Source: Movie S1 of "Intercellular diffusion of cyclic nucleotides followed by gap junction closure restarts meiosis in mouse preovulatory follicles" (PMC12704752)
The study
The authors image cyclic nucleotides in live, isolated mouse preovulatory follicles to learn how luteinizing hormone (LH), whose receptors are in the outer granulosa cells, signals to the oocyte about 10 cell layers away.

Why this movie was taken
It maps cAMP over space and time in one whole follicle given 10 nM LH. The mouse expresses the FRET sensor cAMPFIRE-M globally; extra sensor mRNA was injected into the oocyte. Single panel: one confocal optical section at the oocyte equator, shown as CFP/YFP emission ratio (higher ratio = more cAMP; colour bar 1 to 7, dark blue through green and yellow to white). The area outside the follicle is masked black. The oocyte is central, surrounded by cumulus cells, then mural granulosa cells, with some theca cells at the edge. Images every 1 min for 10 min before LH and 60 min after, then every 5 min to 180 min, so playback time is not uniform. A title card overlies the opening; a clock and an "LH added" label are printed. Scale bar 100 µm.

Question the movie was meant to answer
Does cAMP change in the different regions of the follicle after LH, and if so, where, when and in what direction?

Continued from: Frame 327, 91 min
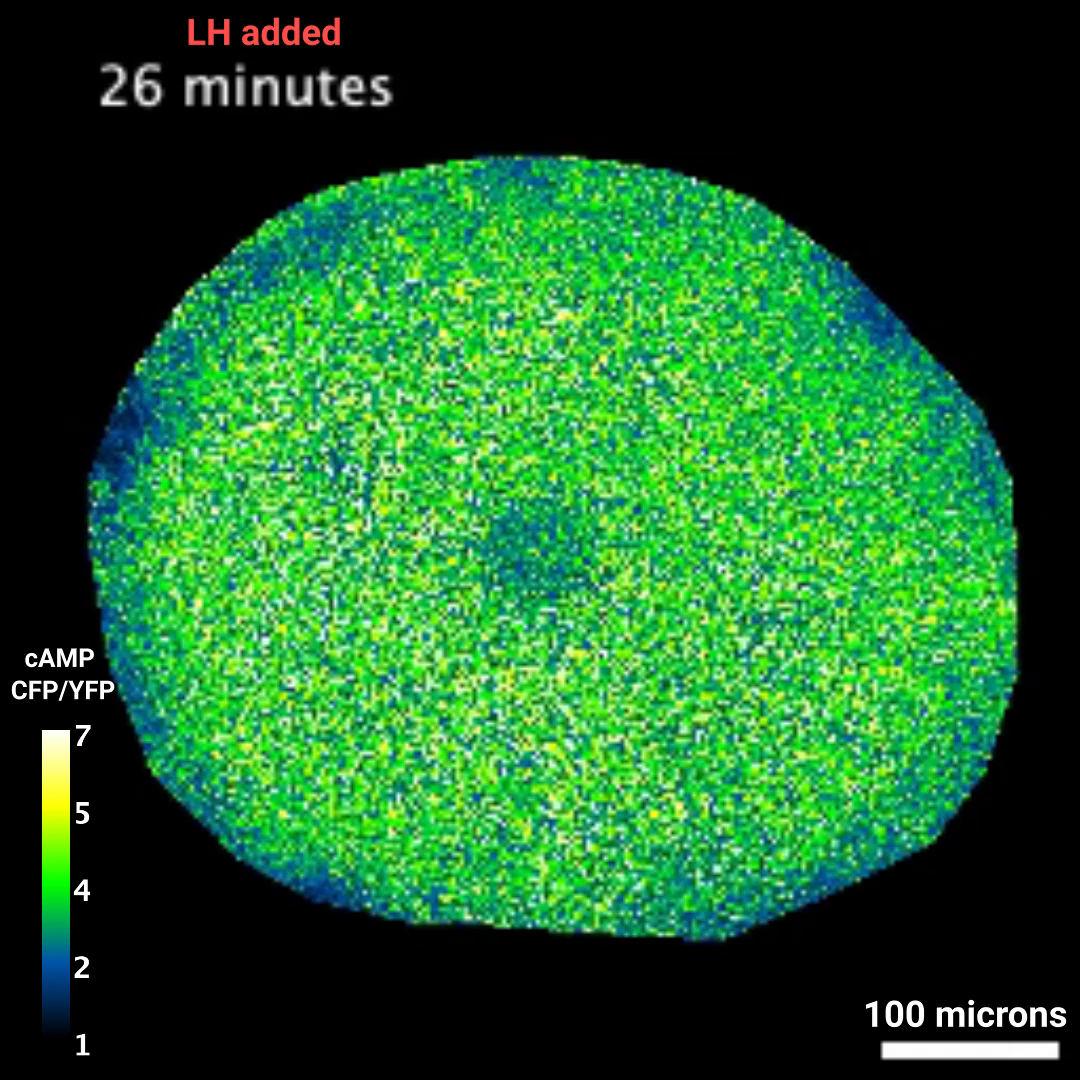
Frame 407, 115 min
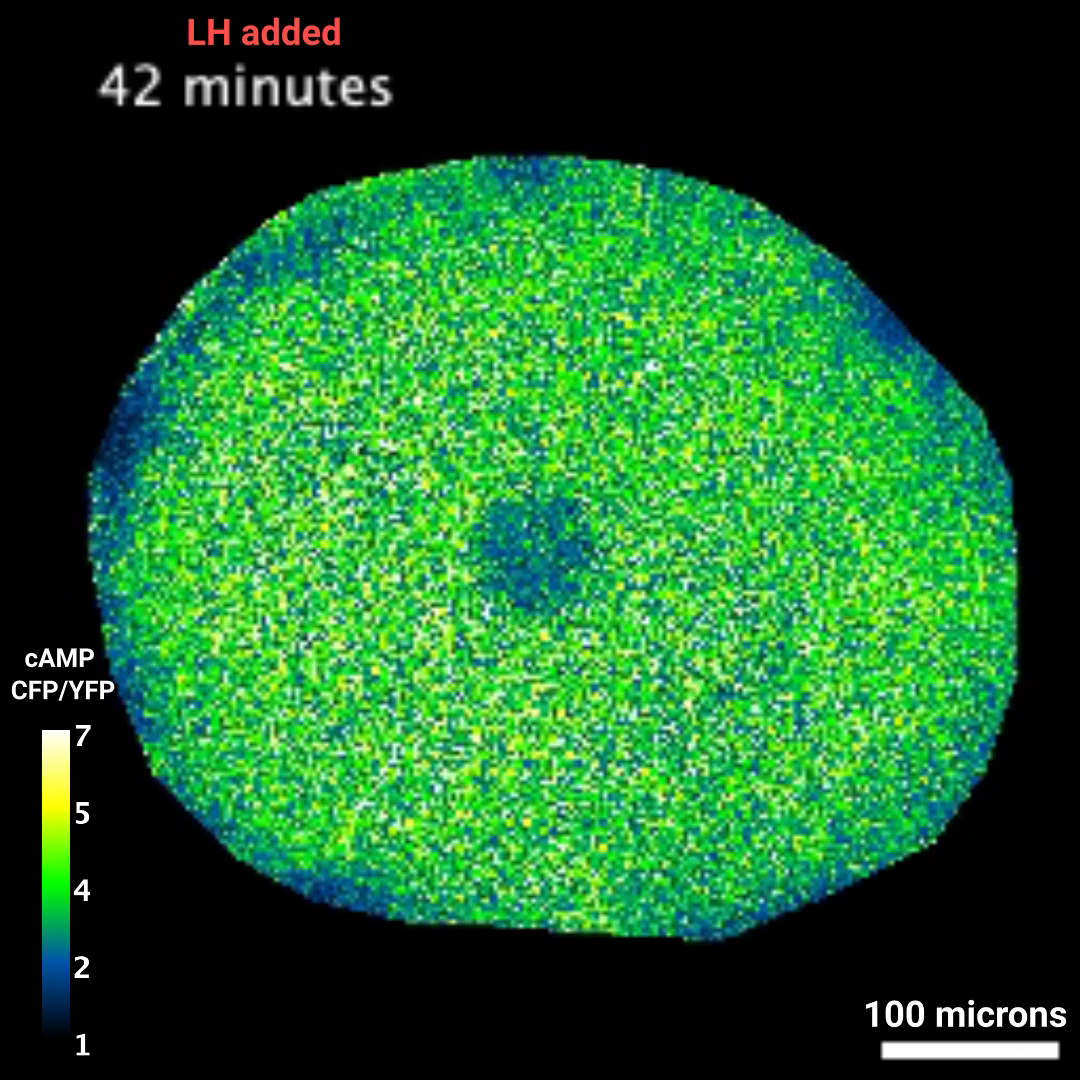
The oocyte keeps lowering its cAMP while the cells feeding it stay high. Between 26 and 42 minutes after LH its ratio drifts from about 3.1 to 2.85, gradually rather than in one step, and its border with the cumulus sharpens. It remains above its pre-LH level of about 2.5, so the oocyte is still shedding the cAMP it gained after LH. The cumulus holds near 4 and most mural granulosa at 3.4 to 4, so LH receptors are probably still driving synthesis in the outer cells.

A growing cAMP difference across the oocyte surface needs stronger degradation inside, restricted entry, or both. In other mouse follicle work, oocyte cGMP falls with a half-time of about 10 minutes after LH (PMC3765613), just before this decline, which fits released PDE3A. LH signalling also closes gap junctions between granulosa cells (PMC13627737), and closure nearer the oocyte would cut its supply. The still-high cumulus shows only that no closure has yet depleted cAMP beside the oocyte, so it does not decide between the two.

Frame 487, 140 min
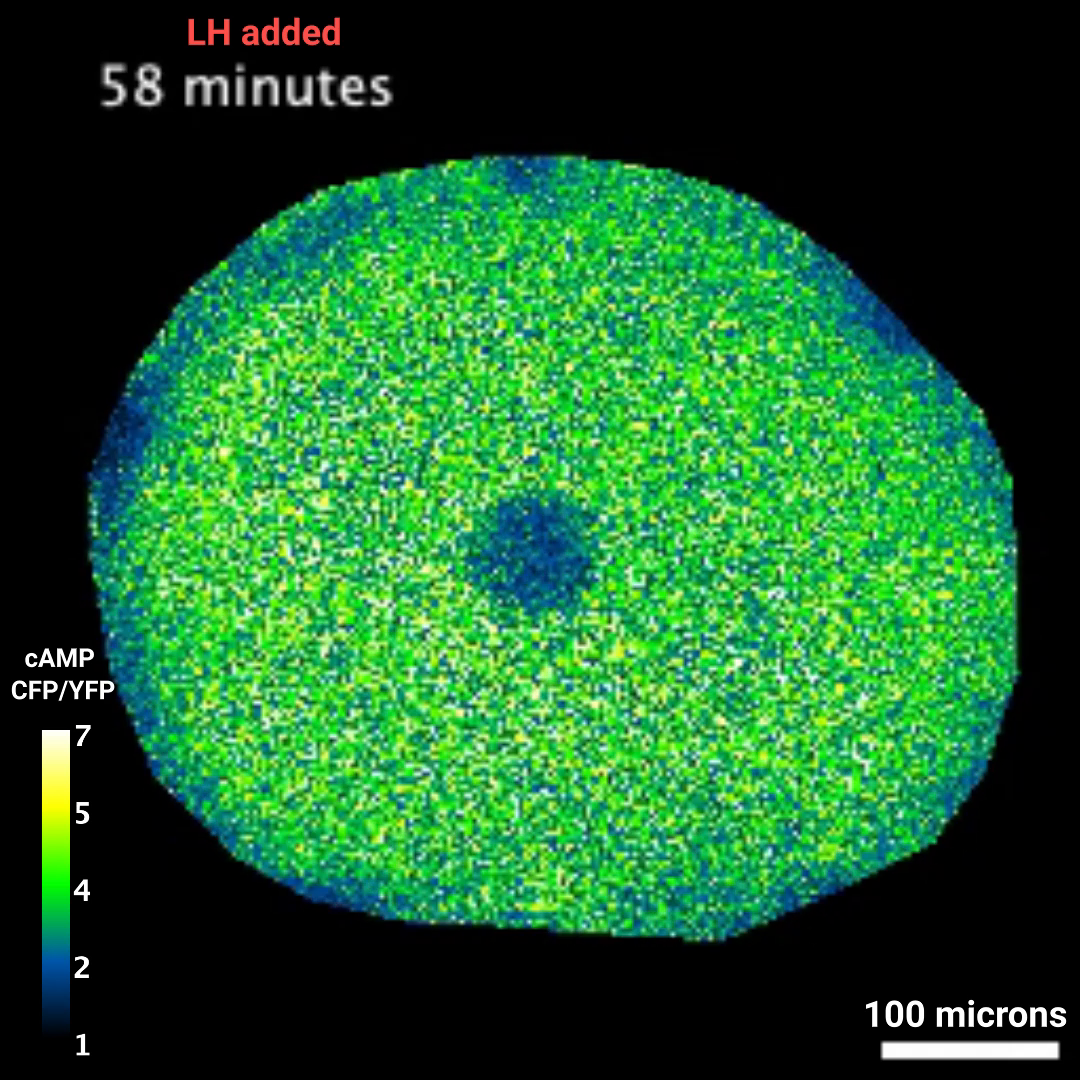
The oocyte has brought its cAMP back down to its pre-LH level and may just be passing below it, the direction needed to release meiotic arrest. Between 42 and 58 minutes after LH its ratio slips from about 2.85 to 2.4, slowly and with some frame-to-frame wobble, crossing the pre-LH value of about 2.5 at roughly 55 minutes. The oocyte darkens as a whole, with no lasting gradient except near its edge, as expected if cAMP mixes quickly within this one large cell.

The cumulus still holds near 3.9, so a waning cAMP concentration outside cannot explain the decline. PDE3A freed from cGMP inhibition and outpacing GPR3-driven synthesis is one explanation. A gradual loss of gap-junction entry into the oocyte is another, long proposed for LH (PMC8867761). A fall this slow, continuing well after oocyte cGMP is expected to have dropped, leaves room for both, and this movie measures neither.

Lower cAMP should reduce PKA activity and eventually allow CDK1 activation, but no nuclear event is visible. The mural granulosa is unchanged over this interval, so there is no sign of desensitization.

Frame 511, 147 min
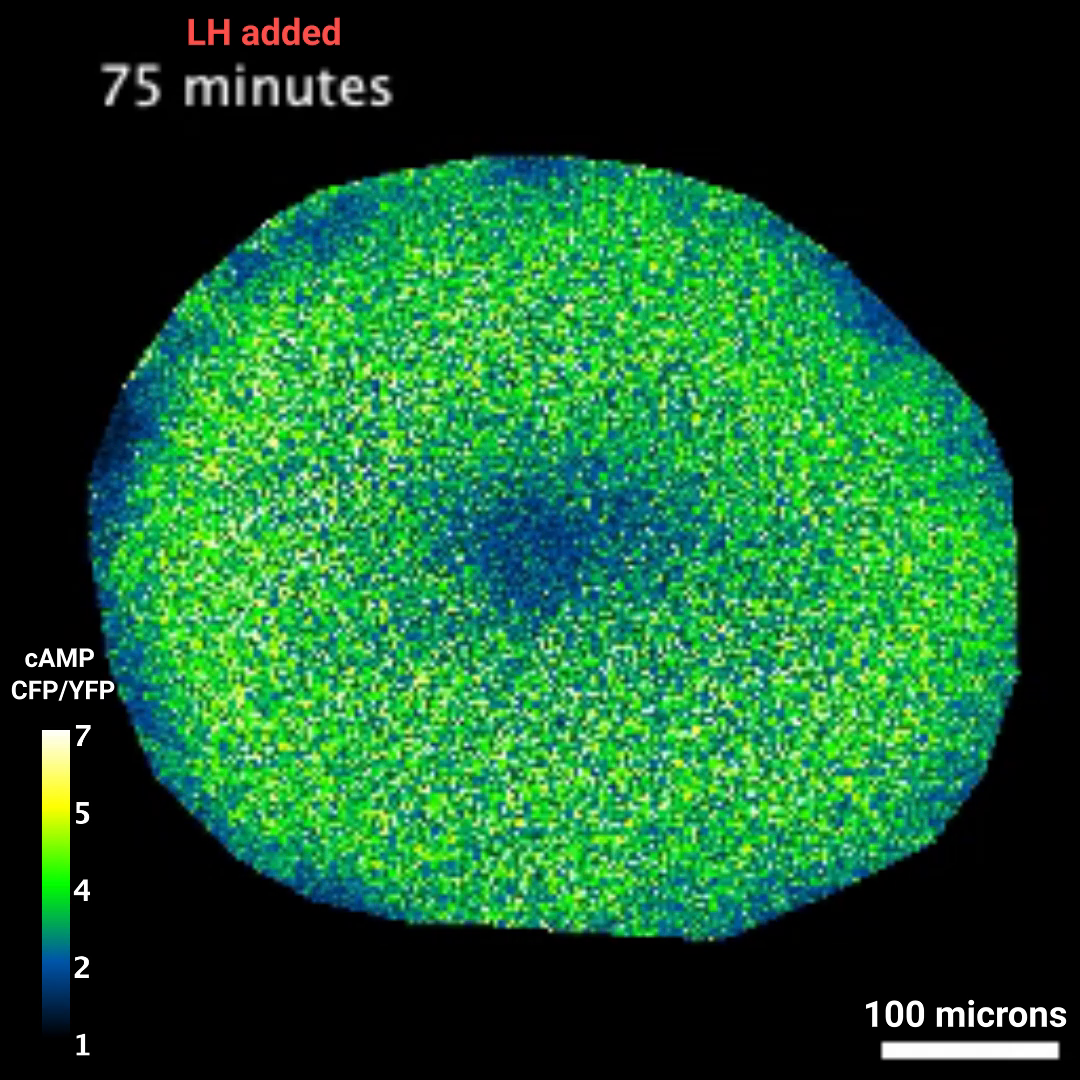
The low-cAMP reading now extends beyond the oocyte into the surrounding cumulus, while the mural granulosa stays high. At 60 minutes after LH the oocyte, at about 2.3 and now below its pre-LH level, sits sharply bounded inside a cumulus near 3.9. The cumulus then slips to about 3.75 at 65 minutes and 3.4 at 70, and by 75 it reads about 3.0. The low zone is now about 150 by 90 µm, reaches farther on one side, and blurs the border of an oocyte that stays near 2.2 without recovering.

Most mural cells still read 3.4 to 3.8, so synthesis there has not shut down. The cumulus may have lost supply, perhaps because LH-induced closure of granulosa junctions has cut it off from the mural cells while its own phosphodiesterases keep working. Drainage into the oocyte through cumulus–oocyte junctions could contribute. The side that drops most is the one that read lowest before LH and filled last, so this may be a region where cAMP supply is always weakest. Because the oocyte's own edge softens at the same time, a drift of the optical section is equally possible.

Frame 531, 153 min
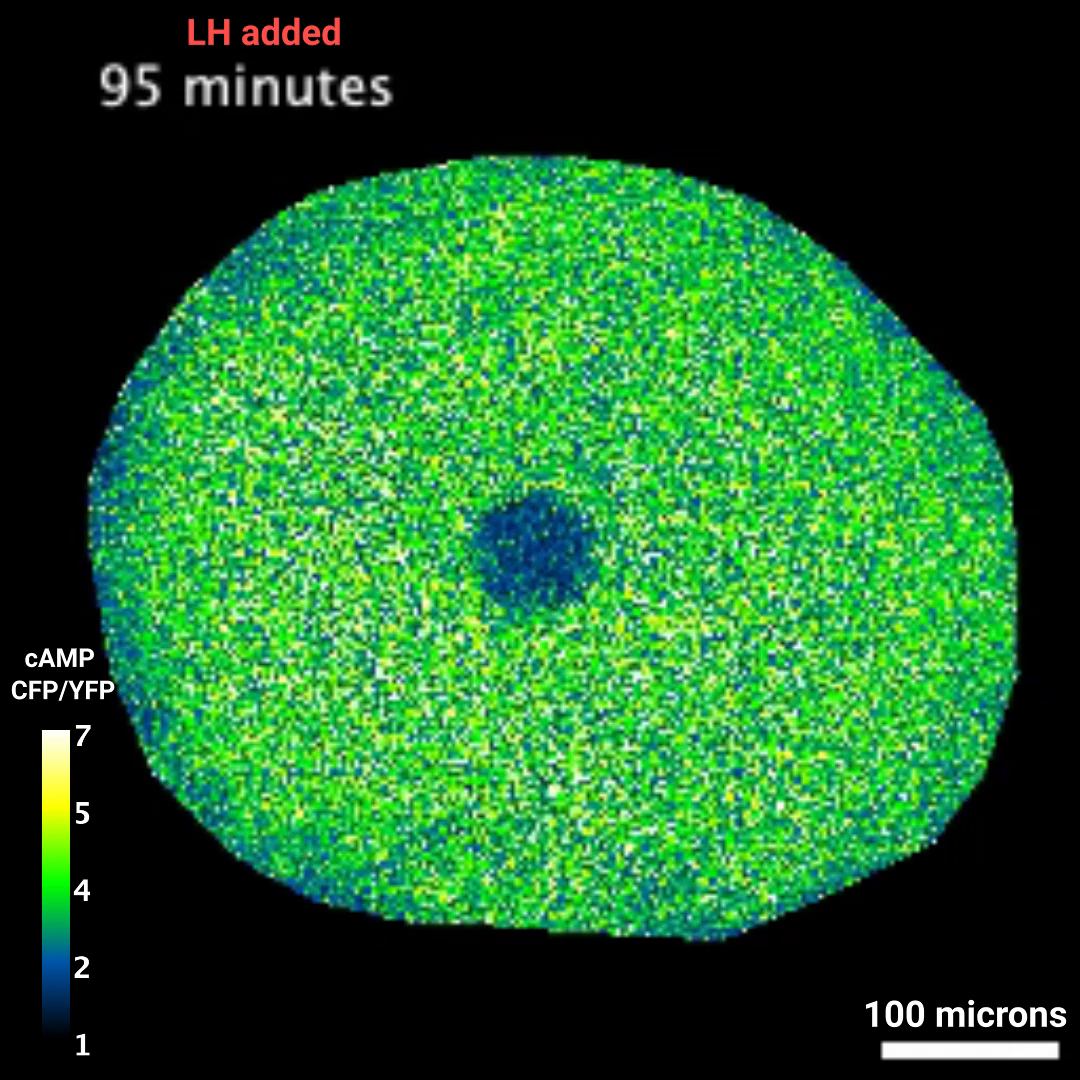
The oocyte still holds its cAMP low, and by 95 minutes after LH it is again a crisp 70 µm cell inside a high-cAMP cumulus. In between, the low zone spreads to roughly 200 by 120 µm at 80 to 85 minutes, with cumulus near 2.6, recovers slightly at 90, and then vanishes within one 5-minute step as the cumulus returns to about 3.9. It had built up gradually and occupied almost the same lopsided area as the low central zone before LH, so it is probably a property of the tissue beside the oocyte rather than cAMP leaking outward from it.

The outer mural rim and the peripheral theca-like patches also brighten in that last step, and the oocyte's border, blurred until then, sharpens. A change of optical plane explains this combination better than sudden cAMP recovery in several layers at once, though a real dip in the cumulus is not excluded.

The oocyte itself reads about 2.2 throughout, below its pre-LH level of about 2.5. In this cleaner section the steep step at its surface shows that removal of cAMP, restricted entry, or both keep it far below its neighbours.

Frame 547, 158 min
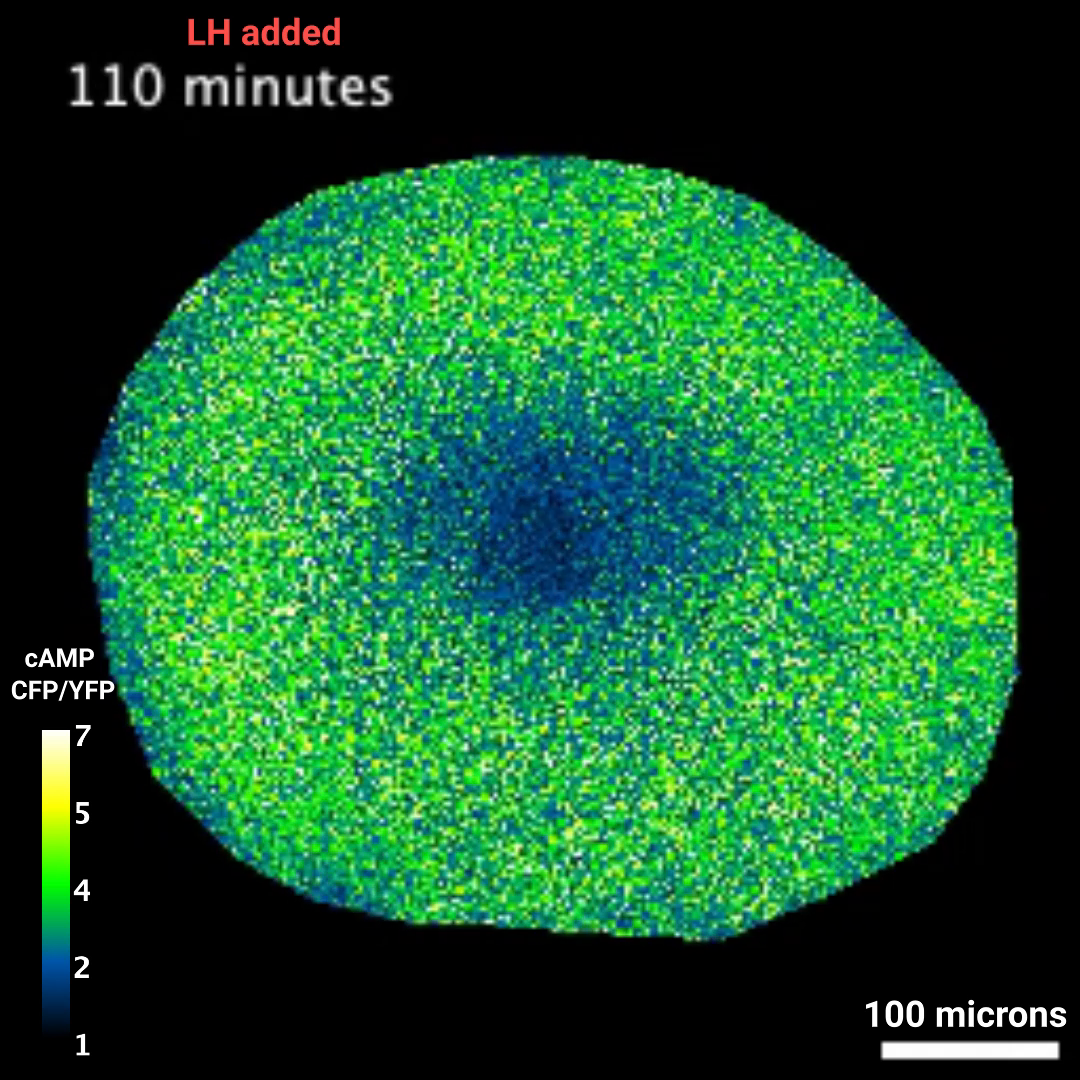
The oocyte keeps its cAMP low, and for a second time the low zone spreads over the surrounding cumulus while the mural granulosa stays near 3.5 to 3.8. At 95 and 100 minutes after LH the oocyte, at about 2.1 to 2.2, meets a high-cAMP cumulus, near 3.9, at a sharp border. At 105 minutes the cumulus has dropped to about 3.25, deepest on one side, and by 110 minutes to about 2.5, in a zone of roughly 190 by 120 µm with the oocyte still a darker core near 1.9.

The dip has recurred in the same lopsided place, which is also where the ratio was lowest before LH. This argues for a distinct region of cumulus or antrum beside the oocyte. Its cells may be intermittently losing cAMP, through weaker supply across granulosa junctions or faster phosphodiesterase activity, while drainage into the oocyte could contribute. Repeated drift of the section through this region is just as possible, since the oocyte's border softens as the dip deepens. Either way, the oocyte shows no cAMP recovery, and reads lower than it did an interval ago.

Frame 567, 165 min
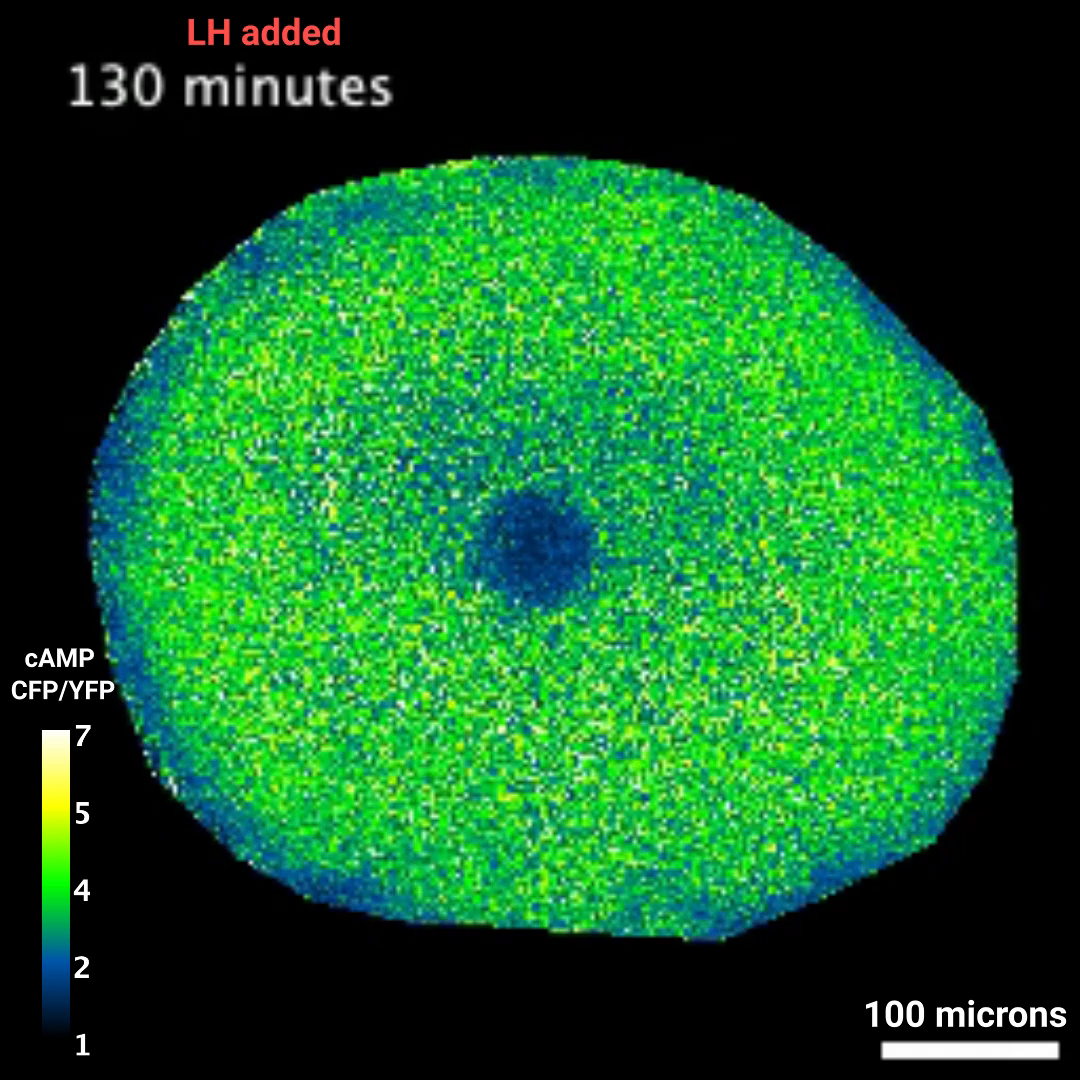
The oocyte remains low in cAMP at 130 minutes after LH, about 2.0, while the surrounding cumulus has climbed back to about 3.4. The oocyte shows no recovery, so its removal of cAMP still outpaces GPR3-driven synthesis and any inflow.

The low zone around it is broadest at 115 minutes, about 210 by 140 µm with cumulus near 2.4. It then retreats step by step, to cumulus values of 2.7 at 120 minutes, 2.9 at 125 and 3.4 at 130, leaving a crisp oocyte about 70 µm across and a mild one-sided dip. The speckle drops across the whole follicle between 120 and 125 minutes, a change in image quality, but the low zone is still there at 125, so that change alone does not account for its disappearance. The oocyte's border sharpens only at 130, so a shifting section remains possible, as does a real cumulus dip that is reversing.

The peripheral rim dims at 125 minutes, together with the speckle change, back to about the level it had at 60 minutes. This probably reflects more theca in the section rather than outermost mural cells losing cAMP. Deeper mural granulosa stays near 3.7.

